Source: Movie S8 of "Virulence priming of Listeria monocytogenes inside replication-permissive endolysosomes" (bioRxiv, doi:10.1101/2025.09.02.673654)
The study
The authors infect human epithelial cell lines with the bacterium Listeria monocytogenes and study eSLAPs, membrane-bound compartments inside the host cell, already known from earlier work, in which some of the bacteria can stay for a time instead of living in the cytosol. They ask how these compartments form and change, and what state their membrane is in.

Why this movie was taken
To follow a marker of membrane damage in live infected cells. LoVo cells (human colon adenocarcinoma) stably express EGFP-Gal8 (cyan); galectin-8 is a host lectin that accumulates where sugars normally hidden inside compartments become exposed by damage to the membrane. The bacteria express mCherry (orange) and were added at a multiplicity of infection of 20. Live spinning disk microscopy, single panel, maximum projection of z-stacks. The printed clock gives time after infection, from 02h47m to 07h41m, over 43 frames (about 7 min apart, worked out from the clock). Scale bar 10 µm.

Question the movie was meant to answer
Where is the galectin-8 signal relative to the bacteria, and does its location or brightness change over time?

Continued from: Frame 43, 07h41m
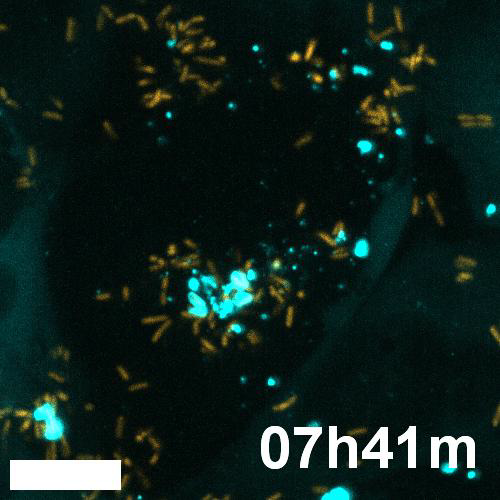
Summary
Listeria enters inside a host vacuole and can perforate it. Galectin-8 reports the breach by binding luminal glycans once torn membrane exposes them. At 02h47m two candidate eSLAPs, each a packed bacterial mass, sat beside one nucleus with only small Gal8 patches. One ruptured by 03h01m: Gal8 covered it, uncoated rods then appeared beside it, and the bright remnant broke up slowly. The other grew steadily from about 1.9 by 1.7 µm at 02h47m to 5.7 by 3.6 µm at 06h45m, and its mCherry rose about tenfold, a doubling time of a little over an hour, so bacteria almost certainly replicated inside. Its membrane was not untouched: besides changing bright patches, a weak Gal8 veil became detectable over its whole face by about 03h43m and roughly tripled by 06h38m, with a nearly continuous rim from 06h24m, while the bacteria stayed confined. It opened by 06h52m. Its membrane then tore into sheets, ribbons and round bodies, and mostly uncoated rods scattered through the cell. From 05h56m, smaller Gal8 coats formed beside bacteria near borders and in neighbouring cells, probably after cell-to-cell spread. At 07h41m the remnants were still bright and some bacteria probably still sheathed.

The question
Gal8 lies mainly on membrane around or left behind by bacteria, rather than on most bacteria themselves. It changes in two ways. While bacteria are packed, it rises slowly: edge patches (02h47m), patches plus a weak veil (03h43m to 05h49m), then a nearly continuous rim (06h38m). At rupture it jumps: all at once at 03h01m, and at 06h52m, when the brightly marked area at the site went from about 24 to 41 µm² and then compacted to under 20 µm² as separate remnants among uncoated rods. Galectin-3 in the companion movie also jumps at rupture. So the surviving compartment carried chronic, mild damage while still holding its bacteria. Projection cannot separate small tears from docked damaged vesicles, the bright signal is saturated, lack of Gal8 does not prove a bacterium is cytosolic, and the long growth is shown by one compartment.

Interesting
1. *Damage without release.* The compartment grew for four hours under a weak, increasing Gal8 coat, so its membrane may be leaky, repaired or patched. Other work shows that listeriolysin O is needed for replication in eSLAPs and may permeate their membrane [PMC7580998]. The coat and confinement are clear, but repair is a guess. Imaging ESCRT-III (CHMP4B) or a cytosol-exposed sphingomyelin probe, with listeriolysin-deficient bacteria as a control, would test this.

2. *Soluble Gal8 depletion.* The central cell's cytosolic pool fell by nearly a third at the 03h01m rupture, held steady, then fell again from about 05h49m to 06h52m as the coat thickened, so later damage there may be under-reported. The lower-right cell's pool also dropped in one step as a new Gal8 coat appeared at 06h38m. A neighbouring cell kept its level, so bleaching is not the main cause; capture by exposed glycans probably is. Photobleaching remnants would show whether Gal8 exchanges, and a second damage sensor, or a glycan-binding mutant of Gal8, would check the reporting.

3. *Membrane pulled apart.* By 06h59m a Gal8 sheet about 7 µm long lay roughly 8 µm from the compartment, joined by a thin strand, and escaping rods later trailed Gal8 threads. Bacterial motility may tear and spread damaged membrane. Confidence is moderate, since motor transport could also do this. Faster imaging with an actin marker, ΔactA bacteria and microtubule depolymerization would separate the two.

